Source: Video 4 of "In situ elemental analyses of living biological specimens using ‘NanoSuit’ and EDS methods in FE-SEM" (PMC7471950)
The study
The authors put unfixed, uncoated specimens (Drosophila larvae, Aloe leaf slices) into a high-vacuum scanning electron microscope (SEM). The electron beam is used to polymerise the natural surface substance into a thin layer, the "NanoSuit". They test whether elements can then be mapped by energy dispersive X-ray spectroscopy (EDS).

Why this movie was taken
It shows SEM observation and EDS analysis of a larva introduced alive. The animal is a wild-type (Oregon R) third-instar larva, about 3 mm long, washed in water and blotted. SEM images are grey-scale by nature; the bluish tint in the frames supplied is not a marker. In the matching figure, magenta marks oxygen in the EDS map and an arrow marks the scanning beam's current position. SEM video was scanned at 10-15 frames/s; an EDS map needs repeated scans of about 20 s each, about 2 min in total. The layout of the EDS part, playback speed and scale are not known.

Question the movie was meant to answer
What does a larva put in alive do in the SEM chamber, and how does this appear in the SEM image and the element map?

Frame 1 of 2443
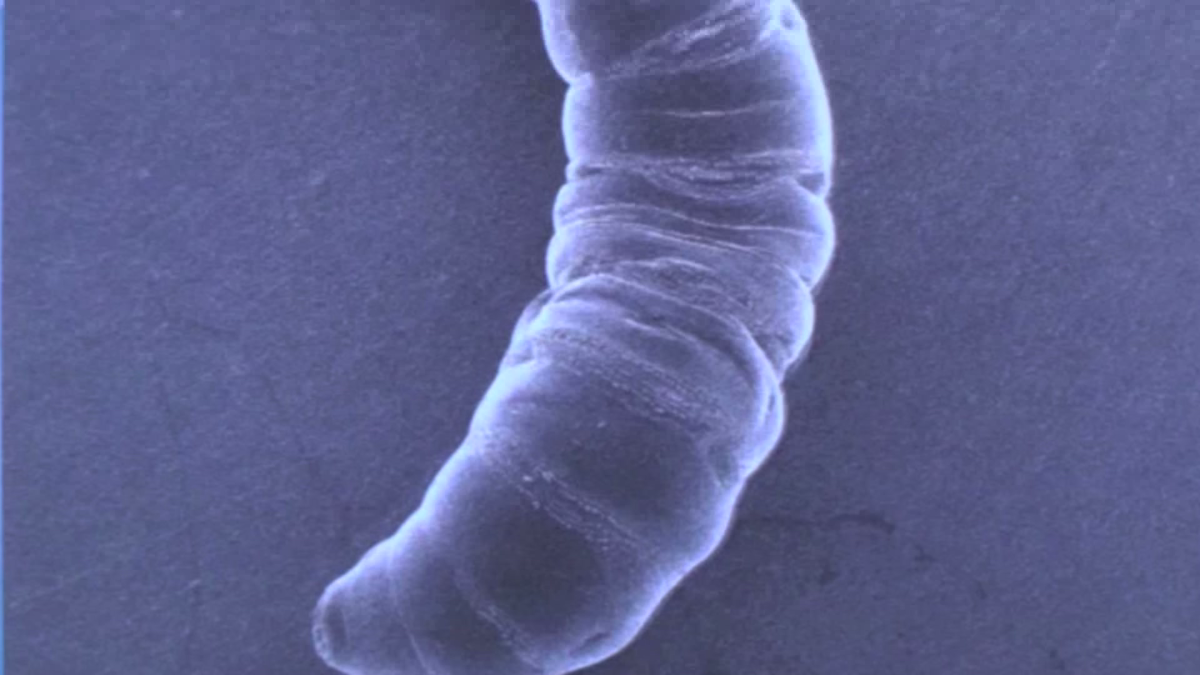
A fruit fly larva is a soft tube held in shape by pressure: body-wall muscles squeeze the haemolymph inside a thin, flexible cuticle. With no rigid skeleton, it crawls by passing waves of segmental contraction along the body, and it bends by shortening the muscles on one side. The cuticle also limits water loss, but in other work untreated soft larvae shrivel in high vacuum. Here the beam should polymerise the larva's own surface substance into a thin film, the NanoSuit, that holds in water and gas. The experiment asks whether an animal protected this way can keep moving, and what that movement does to an element map built up over about two minutes.

At this moment the larva is plump and curved, with rounded segments and no sign of collapse, so it has kept its internal fluid so far. Fine rows crossing the body are probably denticle belts or other cuticular texture near segment boundaries. Mid-body, the cuticle is thrown into closely packed folds while the neighbouring segments are smooth and stretched, which fits local muscle shortening, perhaps part of a contraction wave, though passive folding at the bend is possible. The tapered end is probably the head, partly withdrawn. A single frame cannot show whether the larva is moving.

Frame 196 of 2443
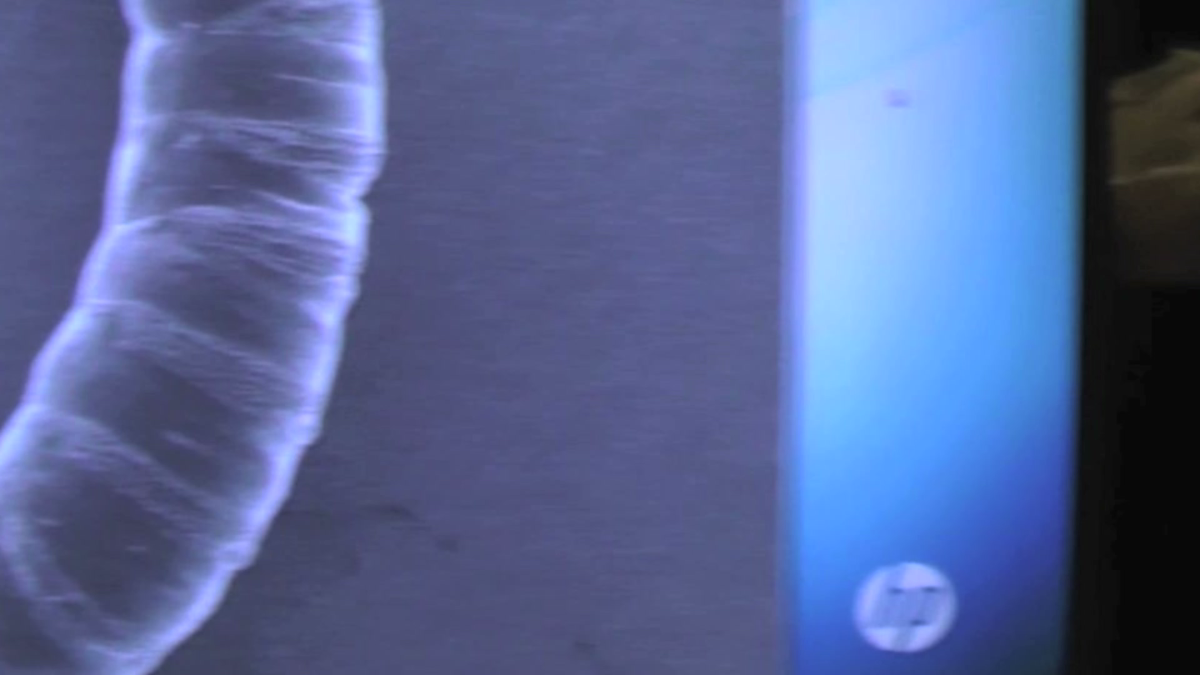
The larva is alive and moving under the beam: its body wall folds and unfolds while the marks on the support beside it stay put, so this is muscle work, not stage drift. The bunched mid-body folds open from their front edge backward, so over about the first seventy frames the creased zone retreats roughly two segments toward the tail. As the segments in front of it re-extend, their cuticular belts shift toward the tapered end, which pushes out slightly and then settles. The trunk then straightens, and creases deepen on one flank near the tapered end, where it bends.

This is the reverse of forward peristalsis, in which the folded zone travels toward the head. If the tapered end is the head, it fits a backward-moving contraction with segments re-extending in front of it, or a stalled contraction letting go in sequence; the rear is out of view, so these frames cannot decide. Either way, active contraction is better supported than passive folding. The segments stay plump, so the surface layer flexes without visible rupture. The final sideways jump is the camera panning across the monitor, not crawling.

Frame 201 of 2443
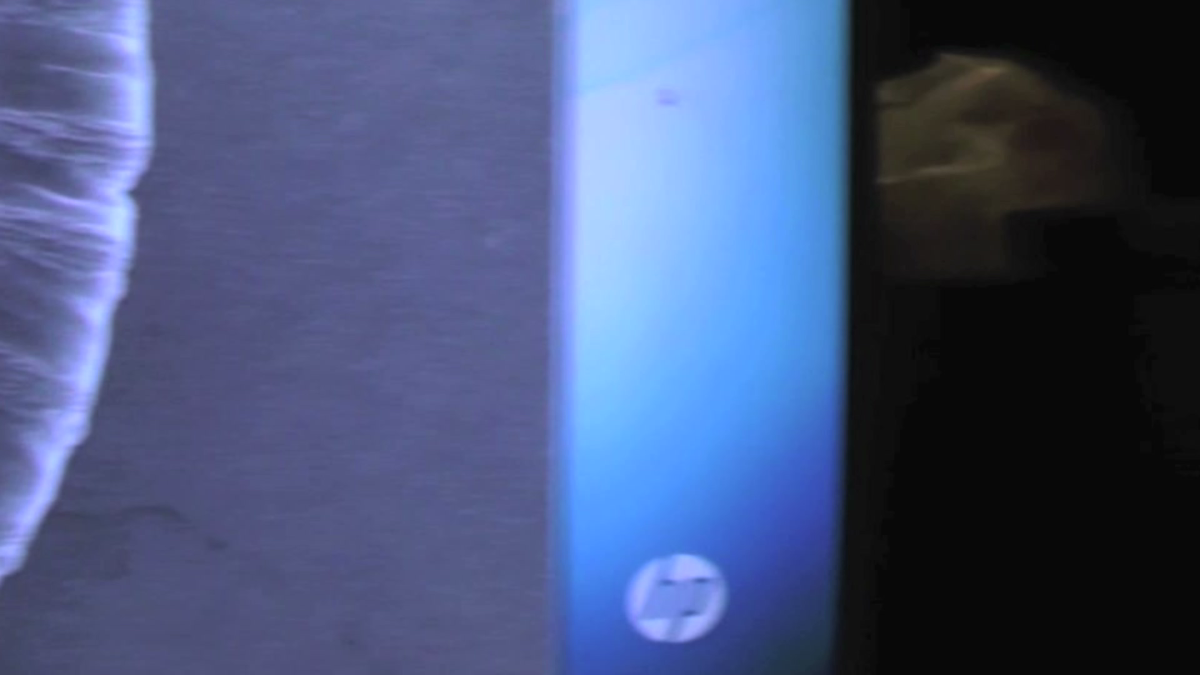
The larva makes no detectable movement of its own over these five frames. Its flank, the marks on the support and the edge of the monitor all shift together by the same amount, so this is the camera still panning, not crawling or bending. The part of the flank still in view keeps its rounded outline and shallow notches at the segment boundaries, so the body wall there is still held out by internal fluid, with no sign of shrivelling.

This does not mean the animal has stopped. In freely crawling larvae a peristaltic wave takes about a second, and a gap this short could easily fall within one slow phase of a contraction. Most of the body, including the presumed head, is now out of view, so muscle activity there cannot be judged.

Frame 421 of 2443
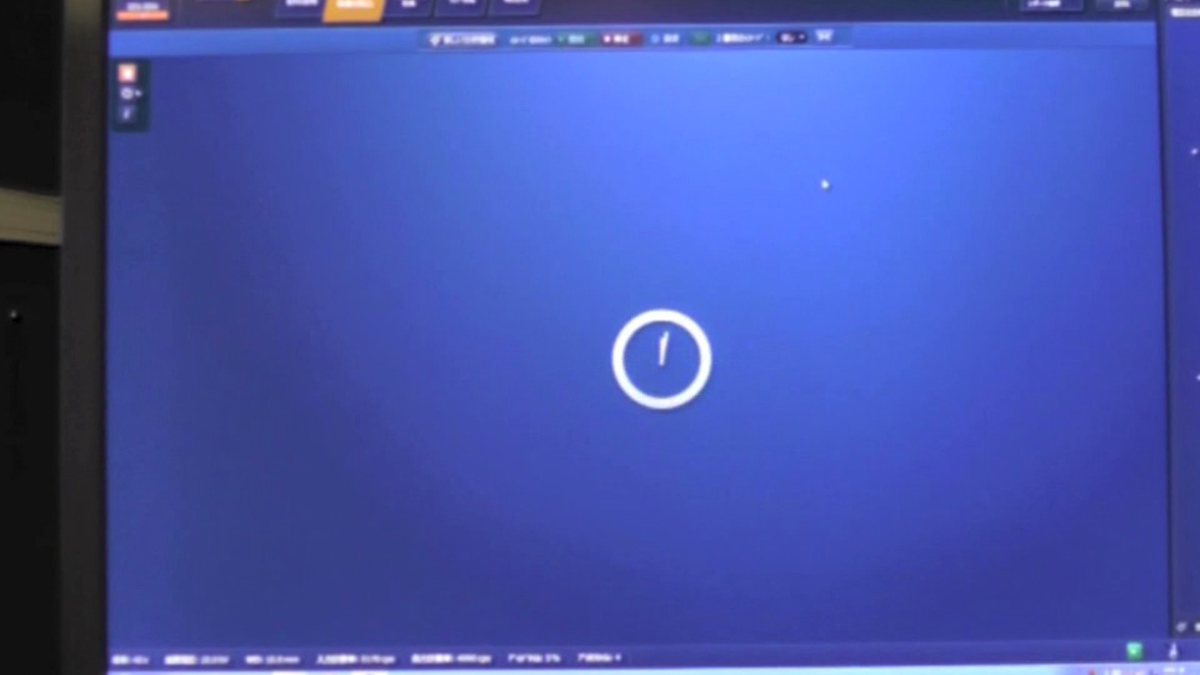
The larva cannot be followed here: the camera has left the SEM image for the EDS analysis screen, which holds no picture of the animal, so these frames say nothing about whether it is still contracting or keeping its fluid. The screen first carries only a short message, apparently that no electron image exists yet; late in the interval, after the pointer reaches the controls, a waiting symbol replaces it, so an acquisition has probably just been started.

What is being set up is a different reading of the same body. Beam electrons knock inner-shell electrons out of atoms in the surface film and outer cuticle, and those atoms emit X-rays characteristic of each element. Such signals are sparse, so each scan takes about 20 s, whereas a peristaltic wave in a freely crawling larva takes about a second. If this larva keeps moving, its segments will probably shift during a scan, distorting or smearing its outline.

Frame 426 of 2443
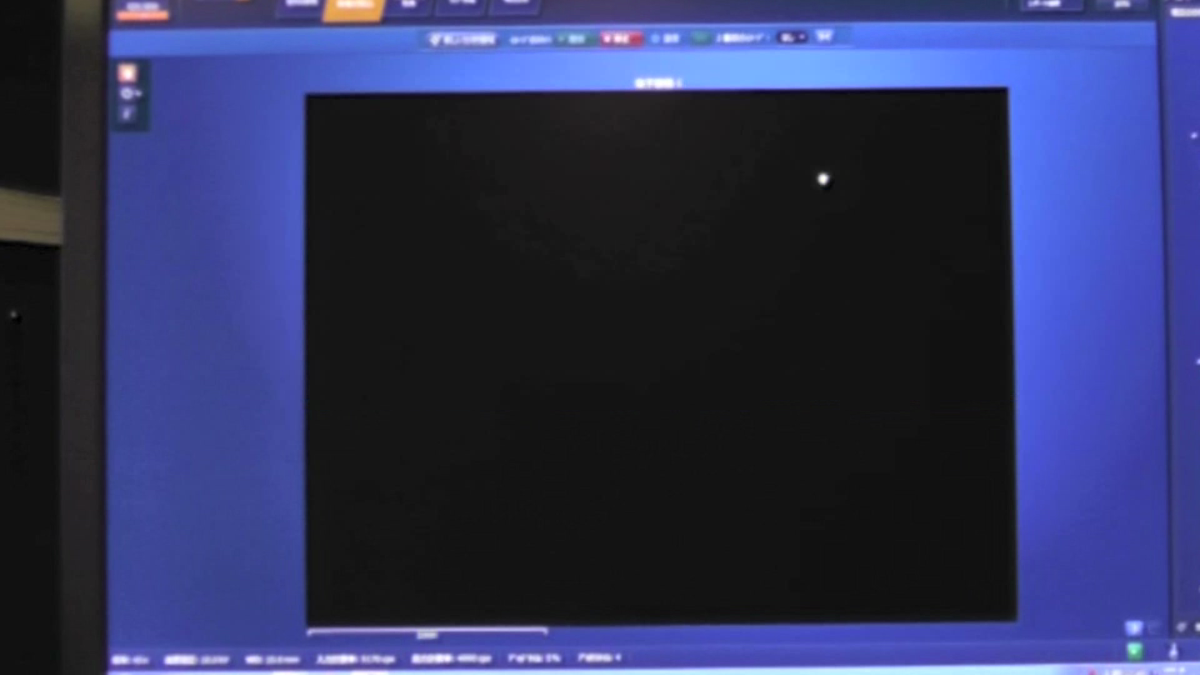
The larva still cannot be seen, so these frames give no evidence about its muscles or its fluid. An empty image field with a scale bar has replaced the waiting symbol, which supports the earlier reading that an acquisition was being started. The blank field means no electron signal has been displayed yet, not that the animal has collapsed or left the beam; the single bright point in it is the pointer, not signal from the larva.

What matters for the biology is how this field will probably fill. If the beam builds the picture line by line, each strip of the body will be recorded at a different moment. A still larva would keep its true outline, whereas one that contracts during the scan would have neighbouring strips captured in different postures, giving a stepped or sheared body edge. The shape of that edge could therefore show whether the animal is still moving.

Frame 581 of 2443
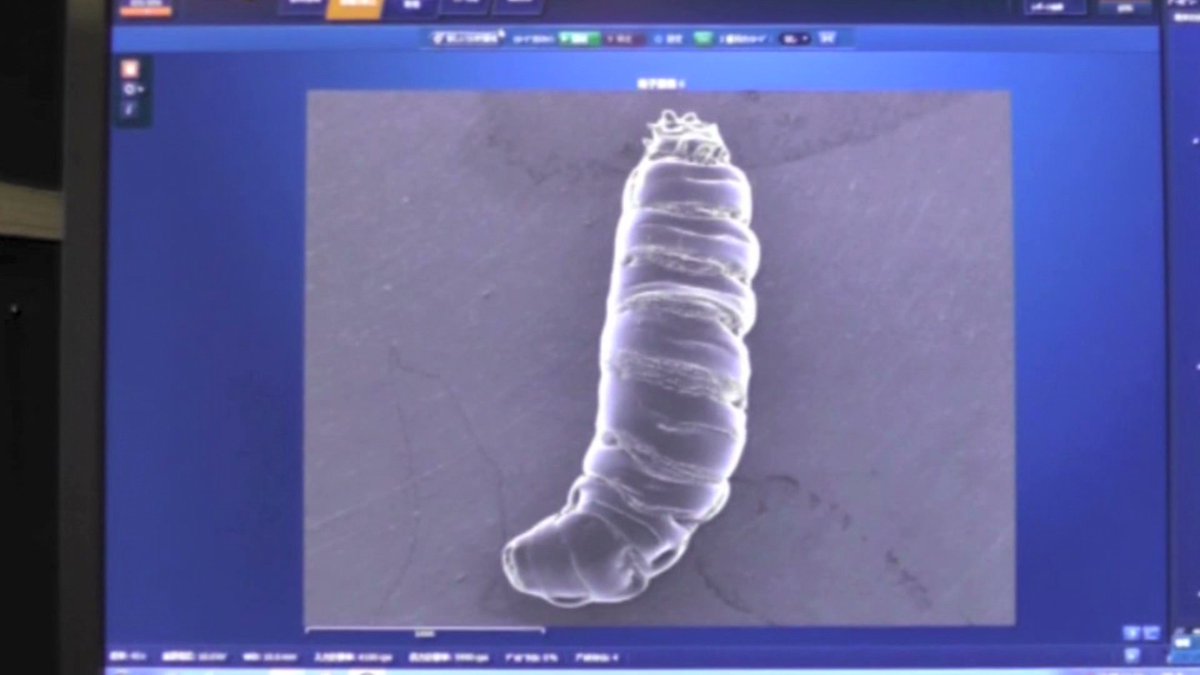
The larva has kept its turgor and whole-body form in the vacuum: its segments are rounded and taut, with no flattening or visible rupture, so the surface layer is probably still holding in haemolymph. The crown of projections at one end fits the tail, with its posterior spiracles and sensory cones, which would make the narrower, sharply bent end the head. Longitudinal muscles shortened on the inner side of that bend could produce the curve and the crowded creases there.

The beam recorded the body line by line from tail to head, as predicted, so the two ends belong to different moments. The trunk outline is smooth and unstepped, which argues against large, fast movement there during the scan. Near the head, the bend could be a held posture or turning partway through the scan. Once the image is complete it stays fixed, so its lack of change does not show that the larva has stopped moving.

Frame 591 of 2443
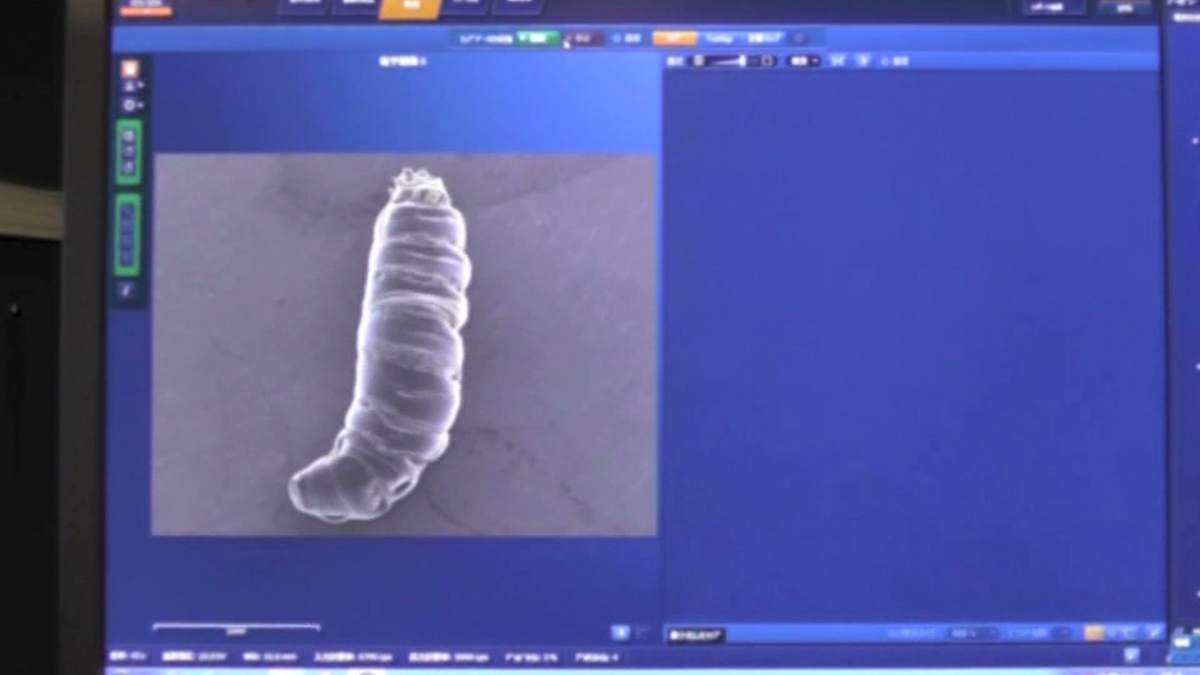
The larva shows no new behaviour here: the same stored electron image, with the same bend near the presumed head and the same creases along the trunk, returns at a smaller size beside an empty panel. The animal has not shrunk, as its scale bar shrank in proportion, and the brief blackout was the display changing, not loss of the specimen. Its present movement and turgor are unknown.

This frozen posture now probably serves as the reference for the element map. Oxygen and carbon X-rays should come from the surface film and the chitin and protein of the outer cuticle, since electrons at typical SEM energies reach only micrometres into such material; muscle and most of the haemolymph should contribute little. The map will therefore chiefly trace where the body surface is. If the muscles keep contracting, the oxygen signal should stray from this outline, probably most at the mobile head end.

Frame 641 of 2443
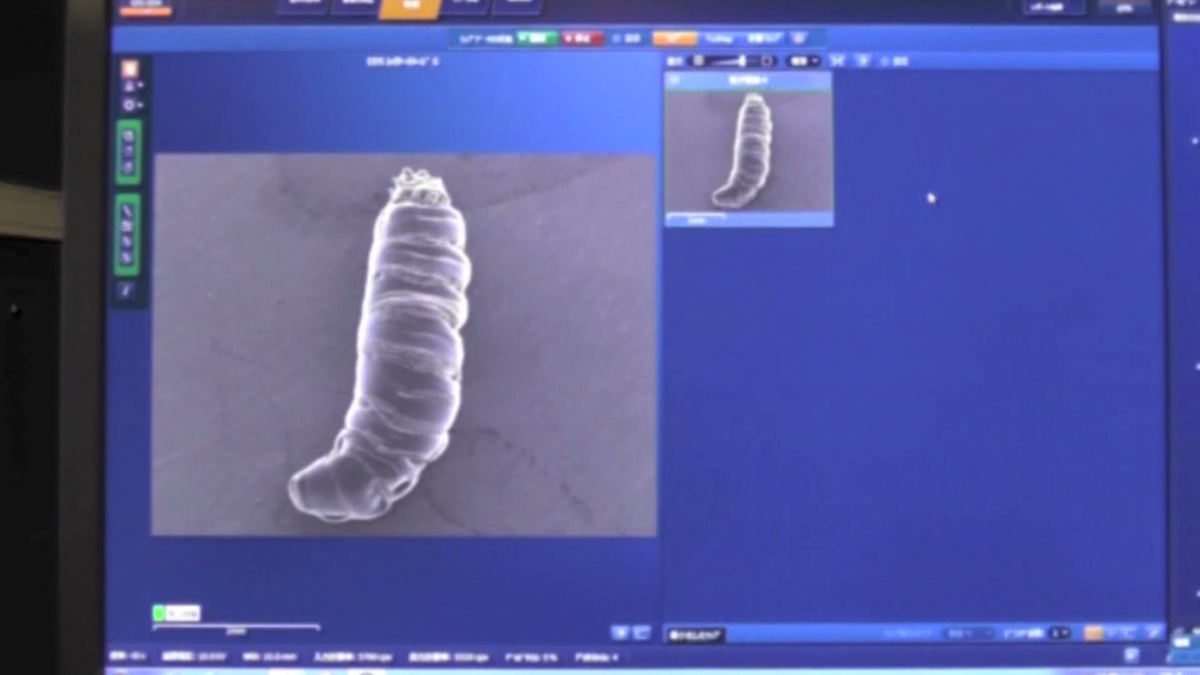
The larva shows no change in posture: the bent presumed head, the crown of tail projections and every crease along the trunk match the earlier image. The copy that appears in the side panel is that same stored picture, so it is no evidence of a still animal.

The element analysis is probably just starting, because a small progress indicator appears beside the picture. A strip across the tail end darkens for a moment and then recovers without advancing over the body, so it is a display flicker, not the beam redrawing the animal. No element signal is visible yet.

The unchanged outline is therefore most simply the old picture left in place as an underlay, and the larva could be contracting unseen. This supports the earlier idea that this posture serves as the map's reference.

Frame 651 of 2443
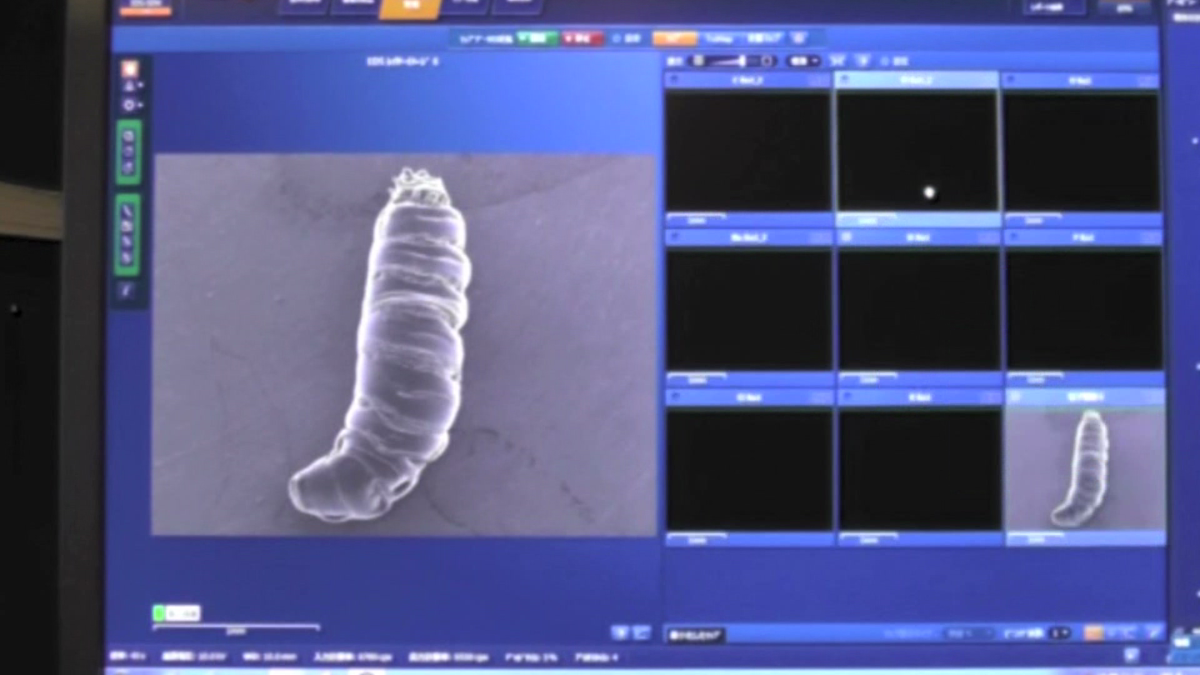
The larva shows no change in posture: the bend, the trunk creases and the tail projections in its electron image all match the previous picture. That picture may be a stored one, so it does not show whether the muscles are active now. What changes is the readout. Eight empty element panels open and the small electron image moves in beside them, which strengthens the view that mapping is under way. The lone bright spot in one panel is the pointer, not an element in the animal.

The blurred labels seem to include carbon, oxygen and sodium. Carbon and oxygen, and nitrogen if it is included, would come from the surface film and the chitin and protein of the outer cuticle. Sodium, potassium and chlorine are abundant in haemolymph, but this lies mostly beneath the depth sampled, so their maps will probably stay faint unless salts sit on the surface. Dark panels mean too few X-rays displayed so far, not absent elements.

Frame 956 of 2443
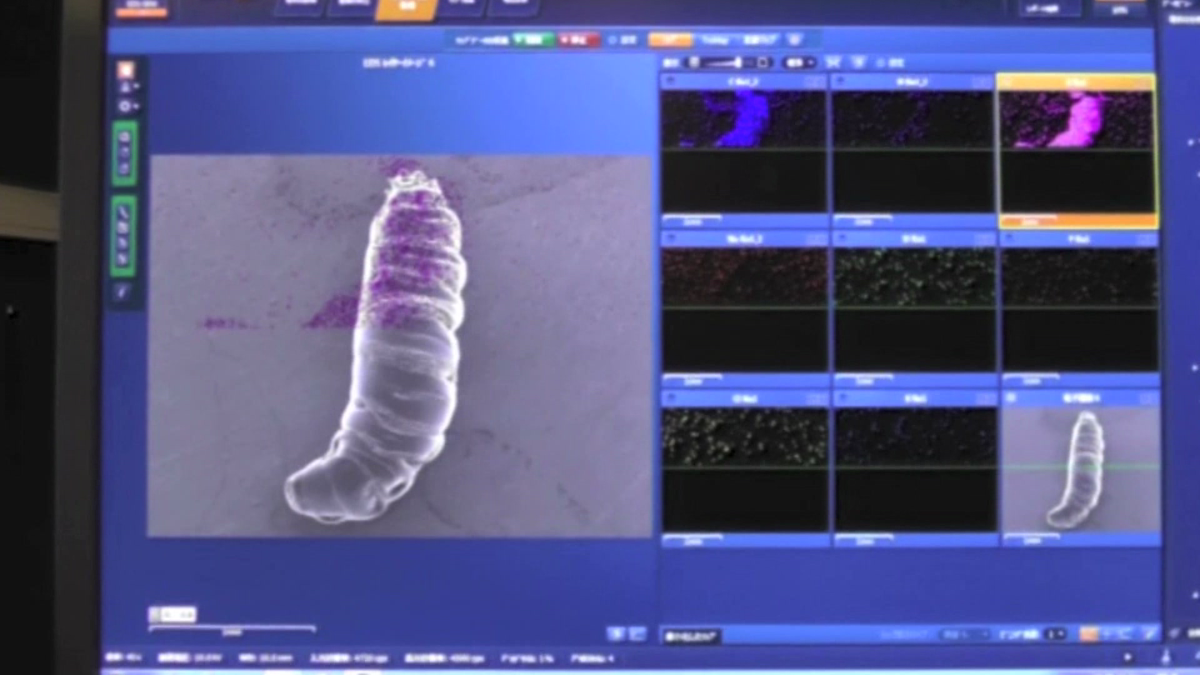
The larva has changed posture since its reference image: its trunk now bends further toward the side where the presumed head already lay. The oxygen signal, from the surface film and outer cuticle, largely follows the stored tail and rear trunk, though some lies beyond the tail crown. At the current scan line it spills past the body edge on that side and leaves much of the opposite flank empty. Carbon traces the same curve, which favours a displaced body over oxygen-rich material on the support.

Longitudinal muscles shortening on the inner side probably drive this bend, although passive shifting of the body cannot be excluded. The thin, separate streak farther out could be the head or anterior body caught at this level. The unchanged electron image beneath must therefore be a stored underlay, settling the earlier doubt. Nitrogen outlines the body only faintly; most other element maps show scattered counts with little body contrast, so they say little about haemolymph salts.

